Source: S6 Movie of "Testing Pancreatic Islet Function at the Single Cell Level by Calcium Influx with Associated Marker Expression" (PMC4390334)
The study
The authors image calcium in intact, isolated pancreatic islets during repeated glucose challenges, follow single cells, then fix and immunostain the same islets for insulin, glucagon and NKX6.1 to identify each cell.

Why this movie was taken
It is a close-up of one cell in a wild-type (ICR) mouse islet, captioned as a glucagon-positive α cell; the companion S7 Movie shows a β cell. One passage of the text cites S7 for the α cell, so the labels may be swapped. The yellow circle presumably marks the selected cell. Green is the calcium dye Fluo-4 AM (brighter when calcium rises), which reaches only the outer one or two cell layers. Single panel, AxioZoom V16, 70X setting. 126 images, about 17 s apart, 18 per 5-min step: 2.5, 15, 2.5, 15, 2.5, 15 mM glucose, then 30 mM KCl in low glucose. Imaging paused during solution changes. No clock or scale bar is visible in the frames supplied.

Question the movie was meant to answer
How, if at all, does calcium in the circled cell change across the successive glucose steps and KCl?

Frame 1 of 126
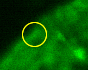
The islet is resting in 2.5 mM glucose, when β cells should be quiet and α cells are typically active. In mouse islets, β cells form most of the core and α cells lie mainly in the mantle; the circled cell sits at the islet margin, which fits an α cell but does not prove it, since β cells reach the surface too and the S6/S7 labels may be swapped.

From other work, a β cell metabolises glucose, its ATP/ADP ratio rises, KATP channels close, the membrane depolarises and voltage-gated calcium channels open, triggering insulin release. α cells carry similar channels but often fire calcium spikes in low glucose and are restrained when glucose rises, partly by neighbouring β and δ cells. The three 15 mM steps will test which pattern this cell follows, and KCl will depolarise it directly, bypassing metabolism.

At this moment the circled cell holds a modest Fluo-4 signal, much like most neighbours, while one cell deeper in the islet is far brighter. That cell may have high calcium, more dye, or be damaged; Fluo-4 intensity alone cannot separate these. A single frame gives only a baseline, and at 17 s sampling brief spikes could be missed.

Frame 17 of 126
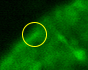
The islet stays at rest through almost all of this first 2.5 mM glucose step, about 4.5 minutes, with no wave or synchronised rise in calcium. That is what quiet β cells should do, since their open KATP channels hold the membrane too negative for calcium channels to open.

The circled cell behaves differently. About 1.7 minutes in, its Fluo-4 signal jumps by nearly 30% in a single image and is back at its resting level in the next, while every neighbour and the deeper bright cell stay flat. A change confined to one cell is hard to blame on focus, so this is probably a brief calcium spike. In other work, α cells in intact mouse islets oscillate in low glucose through L-type calcium channels (PMC3471958), which would fit. One event in this step proves no pattern, and others could fall between samples. The cell also sharpens slightly near the end, but the margin beside it does so too, as a small focus shift would produce.

The cells just beneath it dim gradually. Calcium may be settling there after handling or earlier stimulation, but bleaching or dye loss could do the same. The very bright deeper cell fades but never switches off. A thin process between it and a small elongated body becomes clearer; δ cells are often elongated with such extensions (PMC6697679), but nothing here identifies it.

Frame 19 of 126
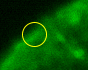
The islet has probably just met 15 mM glucose for the first time: by the frame count, this is the first image after the solution change. Marginal cells on either side of the circled cell brighten in one step, most clearly a cluster further along the edge. The circled cell stays near its resting level, so it shows neither a clear rise nor a fall yet.

The brighter cells could be β cells whose KATP channels are closing and letting calcium in. In other work, though, that response usually lags glucose by a minute or more, because sugar must first be metabolised, and the length of the imaging pause is unknown. The islet also seems to have shifted in focus during the exchange: the very bright deeper cell and its thin process blur and dim together. That could redistribute light among cells, so the brightening is only a possible early response. A sustained rise in the next images would support calcium entry.

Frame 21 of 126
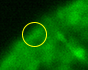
The islet is about half a minute of imaging into its first 15 mM glucose, and calcium is probably already starting to rise in deeper cells. The cell just beneath the circled one and another behind the edge cluster brighten in both steps and now exceed their signal in low glucose. The very bright cell and its process recover and sharpen over the same images, so refocusing after the solution change contributes. But recovery alone should not carry cells past their earlier level, so β cells may be beginning to admit calcium as their KATP channels close. Parts of the margin that had brightened at the exchange soften, which weakens the reading of that edge brightening as a glucose response.

The circled cell brightens by roughly a tenth in one image and then falls back most of the way. The gain is centred on the same spot as its isolated spike in low glucose, so it may be a smaller spike, though the shifting focus makes this uncertain. It shows no sustained climb like the cells beneath it. A β cell could still be metabolising the sugar, while an α cell might simply not have changed its activity, so this does not yet separate the two.

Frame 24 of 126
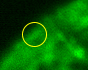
Calcium is probably now rising in individual islet cells, about a minute and a half of imaging into 15 mM glucose. A cell deeper in the islet, behind the cluster further along the edge, brightens over the last two images. A cell just beneath the circled one climbs more gradually and becomes a distinct bright spot. These local, sustained rises strengthen the earlier tentative reading of calcium entry there. Focus alone explains them less well, because the very bright cell changes little, though the softening of its process shows that some drift persists.

The timing suits β cells whose KATP channels have closed, but their identity is unproven. In other work, β cells join the response at different times before gap junctions help synchronise them, and the staggered onsets here would fit that early recruitment.

The circled cell stays near its earlier level. It has not joined its neighbours, which is compatible with an α cell, but a late-responding β cell could look the same.

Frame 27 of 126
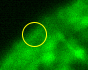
Calcium entry is spreading among the circled cell's neighbours, about two and a half minutes of imaging into 15 mM glucose. The cell just beneath it brightens in every image and now nearly rivals the very bright deeper cell. The cell between them, and others along the flank on the other side, follow with smaller rises. This graded, sustained climb fits β cells with closed KATP channels and open calcium channels, with gap junctions perhaps helping recruit adjoining cells, though no travelling wave is resolved.

The circled cell goes the other way, fading slightly and losing contrast. Glucose may be restraining an α cell, directly or through β- and δ-cell signals. But the nearby islet margin also dims and seems to draw inward, so slight movement or focus drift could explain the loss. The firmer finding is that this cell has not joined its neighbours' rise, which favours an α cell without excluding a late or unresponsive β cell.

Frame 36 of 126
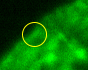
The islet reaches the end of its first 15 mM glucose step with calcium apparently held on a plateau in some cells and falling in others. The cell just beneath the circled one stays bright to the last image, as expected if a β cell's KATP channels remain closed and calcium entry balances pumping. The cluster further along the edge, and the cell behind it, dim mostly within the first few images and stay lower. In other work, β cells often peak and then settle to a lower plateau or oscillate, which could explain this, but the islet margin sharpens at the same time, so refocusing probably contributes.

The circled cell regains its signal and outline in one step early in the interval, then holds nearly steady, with no spike. Because this recovery accompanies the sharper margin, the earlier fade was probably drift rather than glucose restraint. It ends the step about a fifth above its low-glucose level, but dim tissue beside it has gained just as much. Light scattered from the bright neighbours could therefore account for the gain, although a small calcium rise cannot be excluded. The cell beneath it doubled its signal, so the circled cell lacks a comparable β-cell response, which still favours an α cell.

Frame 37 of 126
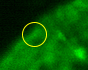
The glucose-responsive cells appear to have shut off most of their calcium entry: by the frame count, this is the first image after the return to 2.5 mM glucose. The cell just beneath the circled one drops from its bright plateau to a faint remnant, and the cell between it and the very bright cell and the nearby flank dim too. In a β cell, falling ATP/ADP would reopen KATP channels, the membrane would repolarise and calcium channels would close, while pumps return calcium to the ER and out of the cell.

This fall cannot be taken at face value, however, because the image is the movie's opening image shown again, matching it down to its fine grain. Either the resting image was reused here, or a true image of this moment was also used to open the movie. The remnant of signal over the very cell that was just on its plateau favours the second, but that is a guess. Until an unrepeated image appears, the reversal and its speed remain unproven.

The circled cell dims by about 15%, along with the dim tissue beside it, which could mean less stray light from its neighbours or slight drift. It shows no α-cell reactivation in this one image.

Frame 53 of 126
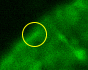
The islet appears to settle back toward rest over about four and a half minutes in 2.5 mM glucose, but these images are the opening sequence repeated in the same order. They add no second observation of low glucose. The faint signal over the responsive cell just beneath the circled one fades until it blends into its surroundings, and the very bright cell fades without switching off. If the block was truly recorded here, that tail would fit a β cell clearing residual calcium with its KATP channels open. If it was recorded at the start, it shows only early settling, bleaching or dye loss. The decay from a brighter state over that particular cell makes the first more likely, without proving it.

The circled cell again jumps by about 30% in one image, 1.7 minutes into the step, and returns to its resting level in the next, with neighbours flat. This is the same single event already seen near the start, not a recurrence. It still looks like a brief calcium spike in low glucose, as an α cell could make, but it counts once. The slight sharpening at the end is also the same image as before, so it gives no new hint of reactivation.

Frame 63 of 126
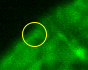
Calcium entry is probably starting again in the circled cell's neighbours, a little over two minutes of imaging into the second 15 mM glucose step. The step opens with the cells beneath the circled one dark, far below their first plateau. These images are not repeats, so calcium there really had fallen at some point after the first challenge, as β cells with reopened KATP channels should allow. From about a minute in they climb, ending above their resting level. In other work, fresh ATP lets β-cell ER pumps take up calcium before KATP closure opens calcium channels, which could explain the opening dip, although a focus shift at the exchange could also cause it. The rise starts later than in the first challenge, where it was under way within half a minute of imaging, but the unrecorded pauses may differ.

The very bright deeper cell also dips and then brightens beyond its previous level, as it did in the first challenge. The earlier view that it reflects only dye load or poor health looks too simple; it may also respond to glucose.

The circled cell fluctuates around its earlier level without a spike that stands out. Its second failure to climb with its neighbours favours an α cell, but clear glucose suppression is not resolved.

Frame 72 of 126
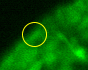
The circled cell's neighbours end the second 15 mM glucose step with calcium apparently still raised. The cell just beneath it and the flank alongside climb somewhat further, then largely hold. In β cells this would mean that KATP channels stay closed and calcium entry roughly balances pumping. The plateau beneath the circled cell stays well below the very bright cell, whereas the first challenge brought it close. The weaker response there could reflect fewer active calcium channels or less calcium release from the ER, but dye loss or bleaching could also shrink the signal. The cluster further along the edge gains almost nothing, while the cell behind it keeps rising, so the response remains patchy, with no synchronised wave resolved.

The circled cell brightens by about 17% in one image, three minutes into the step, and falls back by the next. The gain is centred on the same spot as its low-glucose spike and exceeds that of the nearby cells, though much of the tissue also brightens a little. It is probably a smaller calcium spike, in which case high glucose has not silenced the cell completely. It otherwise ends near its starting level. After two challenges it shows neither a sustained rise of its own nor clear suppression, which is compatible with an α cell but not diagnostic.

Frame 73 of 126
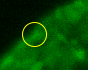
The islet's responsive cells are probably shutting off calcium entry again: by the frame count, this is the first image after the second return to 2.5 mM glucose. The cell just beneath the circled one, and the tissue between it and the very bright cell, fall to a low, even level. This fits β cells whose KATP channels have reopened, closing calcium channels while pumps clear the ion. Unlike the previous return to low glucose, this image is not a repeat of earlier ones, so it is the better evidence that the plateau depended on glucose.

Focus still complicates it. The very bright cell loses over a third of its signal and its thin process nearly vanishes, while the far flank becomes a more distinct spot. The focal plane has probably moved away from the deeper cells during the exchange, exaggerating their fall.

The circled cell also dims, by about a tenth, far less than the cells beneath it. Less stray light from its neighbours or the same shift could explain that, and there is no sign of an α cell reactivating in this image. Whether it spikes in the following minutes will be more telling.

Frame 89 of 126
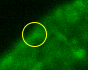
The islet rests through about four and a half minutes of the third 2.5 mM glucose step, while the circled cell fires what looks like a brief calcium spike. Just over a minute in, its signal jumps by about a third in a single image and is back at rest in the next. Neighbours and the very bright cell barely change, and the jump is centred on the same spot as the earlier low-glucose event, so focus or passing debris is an unlikely cause. Brief calcium-channel opening in an α cell freed from glucose restraint would fit, as α cells oscillate in low glucose in other work (PMC3471958). With 17 s sampling, further spikes could be missed. For the rest of the step the cell is steady, with no progressive rise.

The cells beneath it stay low and fade slightly further, with calcium entry apparently shut off. Meanwhile the very bright deeper cell, the elongated body and a small spot between them regain some definition, so the deeper plane has partly come back into focus. If the earlier fall had been only a focus loss, the cells beneath should have brightened again too. That makes a real drop in calcium more likely, as expected of β cells with reopened KATP channels, although bleaching or dye loss may add to the slow fade.

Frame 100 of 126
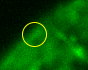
The circled cell's neighbours are probably admitting calcium for a third time, about two and a half minutes of imaging into the last 15 mM glucose step. The cells beneath it stay low or dim slightly for roughly the first minute and a half, then brighten together with the flank and the very bright deeper cell over the last few images. A rise on all three challenges strongly favours glucose-responsive β cells, whose KATP channels close only after the sugar is metabolised. The wait before the rise has lengthened with each challenge in imaging time, though the pauses may differ. The very bright cell climbs along with them, supporting the view that it responds too. Its process and the nearby spot were already visible before the rise, so refocusing alone explains it poorly.

The circled cell does not join. It holds within a few percent of its low-glucose level, looks softer, and gains only slightly in the last image, which light from its brightening neighbours could explain. No spike appears, unlike in the low-glucose step just before. Glucose may be restraining an α cell, but one missing spike is weak evidence at this sampling. The repeated absence of a sustained rise is firmer; KCl should show how far this cell can respond.

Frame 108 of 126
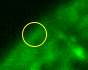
The circled cell's neighbours carry their third calcium rise through to the end of the last 15 mM glucose step. The tissue beneath the circled cell brightens gradually over about the first minute and a half, then mostly holds, while the very bright deeper cell grows brighter still. In β cells, closed KATP channels would sustain this entry while pumps increasingly balance it. The thin process softens as these cells brighten, so sharper focus is an unlikely cause. As in the second challenge, the cell just beneath stays well below the very bright one, and no synchronised oscillation or wave is resolved.

The circled cell flickers within a few percent and ends near its level at the start of the step, slightly soft in outline, with no spike resolved in this whole challenge. It has now gone through three challenges without a sustained rise like its neighbours', which makes a typical β-cell response unlikely. Its isolated spikes show that it is not inert, so an α cell is the better fit. Glucose suppression is still unproven, since the spikes are few and smaller single-image gains occurred in earlier high-glucose steps.

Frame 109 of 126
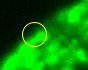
KCl has probably just depolarised the islet's cells directly, and the circled cell appears to flood with calcium: by the frame count, this is the first image after the change to 30 mM KCl. Raised external potassium makes the membrane potential less negative even with KATP channels open, so voltage-gated calcium channels open without help from glucose. A sharp band inside the circle more than doubles its signal and reaches the limit of the recording, together with the adjoining flank and one cell in the edge cluster. The margin sharpens too, so focus may contribute, but this jump far exceeds every earlier shift.

The band lies somewhat deeper than the circled cell's resting position. The very bright cell and the flank shift the same way, by less or about as much, so tissue movement explains most of this, but part of the band could belong to a neighbour.

If the band is the circled cell, it has ample working calcium channels, and its lack of a sustained glucose rise reflects cell type or metabolic coupling. In other work, KCl raised Fluo-4 signal in both α and β cells (PMC3471958), so this response cannot identify it.

Deeper cells gain less, and the very bright one hardly changes, perhaps because its signal was already near saturation. The imaging pause hides the speed of onset.

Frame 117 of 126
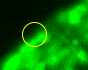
The islet's excitable cells are relaxing from their KCl peak toward a lower calcium level over a little more than two minutes of imaging. The circled cell fades gradually, as do the flank next to it and the cells beneath, yet it remains well above its signal in the glucose steps. High potassium should still hold the membrane depolarised. In other work, steady depolarisation partly inactivates calcium channels while pumps and exchangers keep clearing the ion, so a peak gives way to a plateau.

The far flank and one cell in the edge cluster barely fade, perhaps because their signal is saturated. The margin also shifts slightly inward, so drift or bleaching may add to the decline elsewhere.

This persistence strengthens the case for real calcium entry at KCl rather than a brief focus artefact. As it fades, the bright band resolves into two portions, so the circle may include part of a second cell.

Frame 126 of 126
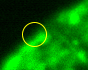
The islet's excitable cells keep settling from their KCl peak through the last two and a half minutes of imaging, slowly and without a new spike or wave. The circled cell fades slightly more but still stands out from the tissue beneath it, so calcium entry through channels that have not inactivated probably still offsets much of the pumping. The far flank and the edge-cluster cell now lose the borders of their brightest areas too, which suggests they were also declining, with saturation hiding it earlier. Because the whole islet dims gently, bleaching or dye loss probably contributes.

Across the movie, the circled cell shows no sustained rise of its own in three glucose challenges, then responds strongly to KCl. It also fires brief, isolated calcium spikes: the two clearest, each about 30%, come in low glucose, and weaker single-image gains come in the first two high-glucose steps. This argues against a typical glucose-responsive β cell and fits the α-cell caption. Too few spikes were caught to show that glucose suppresses them, and a poorly glucose-coupled β cell or a δ cell is not excluded, so the immunostaining must settle its identity.

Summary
In β cells, glucose metabolism closes KATP channels, and the resulting depolarisation opens calcium channels. KCl depolarises cells directly. Times count imaging only, excluding pauses.

The images for the second 2.5 mM step (frames 37–54) repeat those of the first (frames 1–18), so the movie holds only two independent low-glucose records. Which step the shared block came from is unclear; its fading signal over a glucose-responsive cell suggests the second.

In low glucose most of the islet stayed quiet. In each 15 mM step, cells beneath the circled one showed a sustained calcium rise, passing their previous level after about 0.5, 1.4 and 2 min. Their signal was low again when the second challenge began and fell at once in the first image after it (frame 73). These repeated rises and reversals suggest β cells, although drift and dye loss affect the traces. No synchronised wave was resolved, and at 17 s sampling fast ones could be missed.

At about 30 min, KCl sharply brightened the circled region, the flank and one edge-cluster cell. The signal then declined slowly but stayed raised to 35 min, probably as calcium channels partly inactivated and pumps cleared calcium.

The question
Largely answered. The circled cell shows no β-like sustained rise in any 15 mM step (frames 19–36, 55–72, 91–108). It ends the first about 20% higher, but so does dim tissue beside it, so scattered light could explain that. Its clearest glucose-step events are isolated single-image spikes of about 30% in low glucose, at frames 7 (shown again at 43) and 77, with neighbours flat. Weaker gains occur in high glucose at frame 66 (about 17%) and possibly 20 (about 12%, during a focus shift). This resembles α-cell spiking, but the events are too few to show glucose suppression. KCl produces a large response from frame 109, still visible at 126. The bright band lies deeper than the resting cell; the tissue moved the same way, but a neighbour may contribute. In the companion S7 movie the circled cell rises in all three challenges, as a β cell should, so the behaviour of both cells supports the captions as labelled. Only the immunostaining can establish identity.

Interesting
1. The cell just beneath the circled one doubled its signal in the first challenge but rose by only about 50–70% later, while the cell behind the edge cluster roughly doubled every time. KCl still drove the former almost to its first plateau, so dye loss alone is a poor explanation; its glucose response may weaken with repetition (moderately sure). A ratiometric calcium sensor, with a control islet given only one late challenge, would test this.

2. The circled cell's spikes were the clearest in low glucose but too sparse to compare between conditions. Imaging at one frame per second or faster in a glucagon-reporter islet would show whether glucose changes their rate (low confidence that it does here).

3. The very bright cell, seemingly joined to a thin process, rose in all three challenges but hardly more with KCl. It might be a δ cell, or a β cell with high resting calcium or saturated dye (low confidence; the process could belong to another cell). Somatostatin and insulin staining, shorter exposures and dye calibration would help.

